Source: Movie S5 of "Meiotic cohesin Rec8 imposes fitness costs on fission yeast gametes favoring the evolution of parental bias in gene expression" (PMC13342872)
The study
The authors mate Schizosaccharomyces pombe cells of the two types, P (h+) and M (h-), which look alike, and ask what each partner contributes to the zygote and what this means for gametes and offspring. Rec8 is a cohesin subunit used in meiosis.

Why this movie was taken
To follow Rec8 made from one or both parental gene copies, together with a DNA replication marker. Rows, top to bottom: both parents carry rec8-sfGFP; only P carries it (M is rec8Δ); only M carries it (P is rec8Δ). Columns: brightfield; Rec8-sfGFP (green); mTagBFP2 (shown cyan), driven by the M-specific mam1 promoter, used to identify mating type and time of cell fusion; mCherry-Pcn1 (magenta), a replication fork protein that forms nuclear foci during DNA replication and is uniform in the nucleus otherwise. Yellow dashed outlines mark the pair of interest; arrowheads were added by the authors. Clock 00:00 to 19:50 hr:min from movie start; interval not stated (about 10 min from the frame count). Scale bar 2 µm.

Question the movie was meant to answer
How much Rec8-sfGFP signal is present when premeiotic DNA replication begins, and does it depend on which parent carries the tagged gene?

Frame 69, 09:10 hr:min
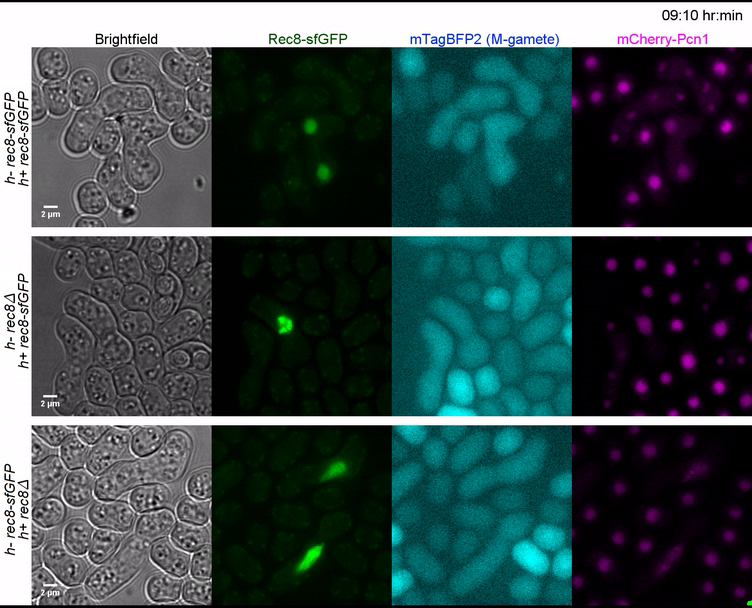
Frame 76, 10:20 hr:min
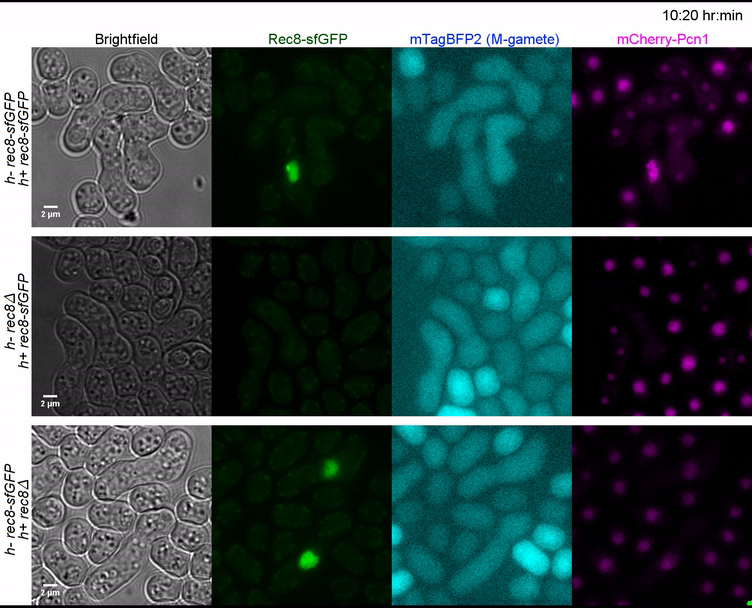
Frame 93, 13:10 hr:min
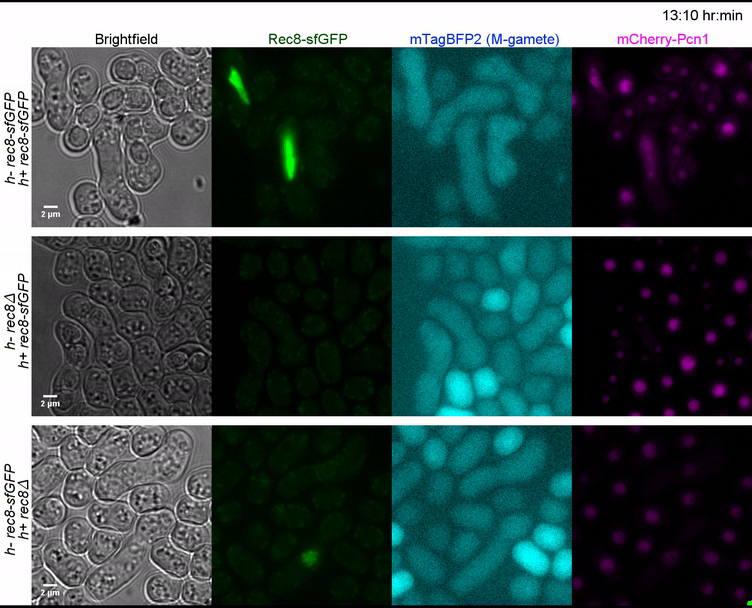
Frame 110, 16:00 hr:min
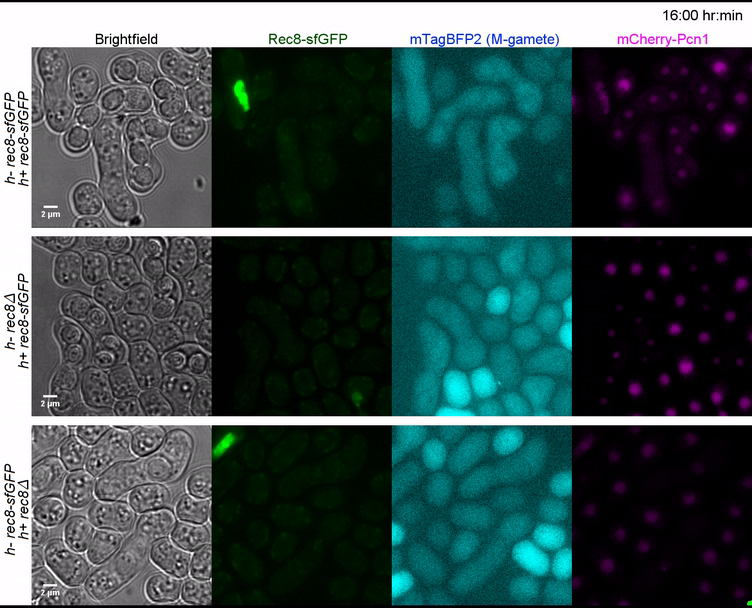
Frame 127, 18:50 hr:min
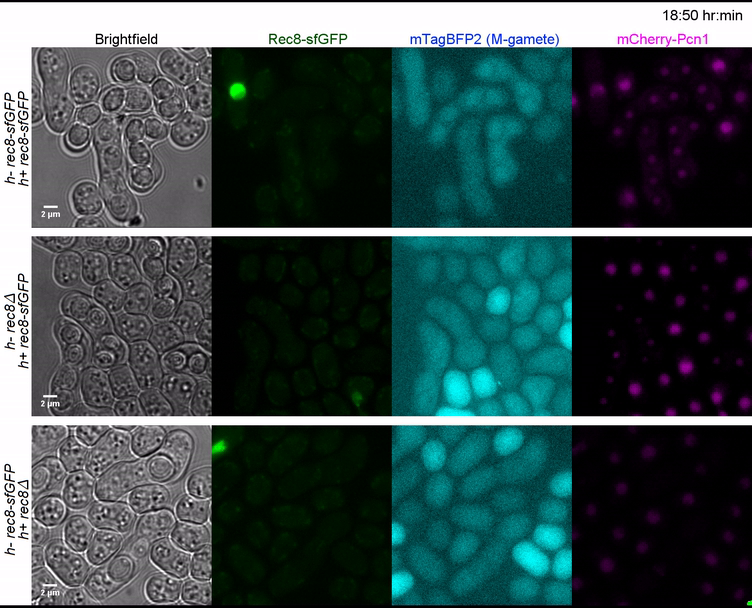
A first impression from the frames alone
M-only zygotes make one large spore around one visible nucleus, with no visible division. Seen: in both older M-only zygotes mCherry-Pcn1 leaves the nucleus as the last Rec8 goes (12:30-12:50 and 13:30), returns to one nucleus, and a single large spore-like body forms around it. Top- and middle-row zygotes make four. Inference: the exit and spore programmes ran on without normal segregation, possibly giving a spore with most of the DNA, which might be diploid or aneuploid. Both zygotes behave alike, so it is probably not a single accident. Pcn1 is not a DNA marker and the view appears to be one plane.

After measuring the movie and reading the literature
M-only tagged zygotes stall; some make one spore
In five of five filmed zygotes whose only Rec8 was a fluorescently tagged copy from the M parent, the nucleus stayed single and compact for about three to five hours, and three of the five ended with one visible spore, whereas four of four zygotes of the untagged M-only cross did divide.

No spindle, DNA or ploidy marker was filmed in this cross, and the untagged comparison came out against a general rule: with unlabelled Rec8 from M only, four of four zygotes in Movies S3 and S8 divided. The finding therefore applies to the tagged M-only zygotes, of which five could be followed.

Normally the moving zygote nucleus rounds up, divides twice and becomes four spores. Both-parent and P-only zygotes in Movie S5 do this: two nuclei, then Pcn1 spreads through the cell, then four nuclei. In the bottom row both nuclei round up at about 9:40-10:20 and remain single, compact and Rec8-positive for nearly three hours. Rec8 and Pcn1 then leave, abruptly in the marked zygote and more slowly in its neighbour. Pcn1 returns near the same spot and one large spore forms there. Neighbouring nuclei stay visible, so the loss is not bleaching or focus.

Movie S6 repeats the stall in three of three zygotes. Their endings differ: one spore; two spores with a bright and a faint body; and about three clustered bodies. Across both movies the stall is five of five and the single spore three of five. In the other two something separated.

Delaying replication by removing one mei3 copy restored division in two of two tagged zygotes, and early M expression of tagged Rec8 gave four spores in the marked zygote of S4. This favours late or scarce Rec8 as a cause, probably made worse by the tag, strain or light.

Two control zygotes weaken the case. One both-parent zygote stalled to the end. Another dispersed its Pcn1 at about Rec8 loss, yet went on to two and then four nuclei. Joint loss is thus not peculiar to M-only, and the dispersal cannot be assigned to anaphase II, where it is usual.

The paper reports aberrant spore number and, in the S6 legend, defective spores rescued by mei3 loss. Figs 2 and S4 do not show the stall; Fig. S5 I know from its legend only. The nearest outside paper links lingering Rec8 to too few spores in other mutants. What is left as new is the long single-nucleus stall and late exit in this tagged cross.

I commit, at about 55%, to failed or greatly delayed meiosis I followed by late exit. Seen: the stall, loss, return and spores. Untested: arrest stage, cause and DNA content. A histone and spindle marker, with tagged and untagged Rec8 side by side, would decide.

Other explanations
1) Tag or strain hypomorph, about 50% as a necessary contributor, compatible with the best reading. For: untagged crosses divide 4 of 4; pmei3 tagged zygote lingers. Against as sole cause: P-only tagged (2 of 2) and mei3-delta tagged (2 of 2) zygotes divide.
2) Hidden or abnormal division: chromatin separated within the envelope, during the dispersal, or out of plane, about 25%. For: Pcn1 is not DNA; fluorescence may be one section or a projection; 2 of 5 zygotes show several bodies afterwards; rec12-delta can pack two nuclear bodies in one spore. Against: no paired nuclei before dispersal in 5 of 5, at 10-40 min sampling.
3) Light or long imaging as main cause, about 20%. For: top-left both-parent zygote stalled; S3 was filmed in red only. Against: another late both-parent zygote and 2 mei3-delta zygotes divided.
4) Chance choice of rare asci. The paper finds 13% aberrant spore number in this genotype (untagged status of those strains not checked). Against: all 5 in two fields alike, though fields were chosen by the authors.

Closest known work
PMC13342872 (source, passages opened): nearest result; same crosses, defective spore number and its mei3 rescue. Left as new: the stalled single nucleus and its late exit in tagged M-only zygotes.
PMC3711041 (opened in passages): nearest outside paper. Impaired Rec8 removal in dfp1-r35 gives many two-spore asci, and rec12-delta keeps nuclear Rec8-GFP about 50 min and can pack two nuclear bodies into one spore. Same: lingering Rec8 with too few spores. Differs: genotype, divisions do occur, shorter delay.
PMC4735346 (opened in passages): nuclear and cytoplasmic proteins mix in anaphase II, correlated with spore formation; nup132 loss causes leakage already in anaphase I. The single dispersal here could be either.
PMC5674143 (opened in passages): bouquet loss gives defective meiosis I spindles; possible route, different cause.
PMC7712896 (abstract only): barrier loss and forespore membrane closure.
From memory, not opened: uncleavable Rec8 blocks meiosis I division.

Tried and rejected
- Bleaching or focus loss: rejected; neighbours steady, signal returns in place.
- 'All M-only zygotes make one spore': rejected; 3 of 5 tagged, and untagged zygotes divide.
- 'Joint Rec8 and Pcn1 loss is unique to M-only': rejected on rechecking; a both-parent zygote shows dispersal at about Rec8 loss, frames 104-106. My first version omitted this, so I lowered the main probability from 65% to 55% and no longer call the dispersal an anaphase II event.
- 'Middle and top rows make four': true of those that finish, not of the top-left both-parent zygote.
- Light as sole cause: weakened, not excluded.
- Blob shapes near background are noisy, so exit times come from montages and fixed-position intensities.

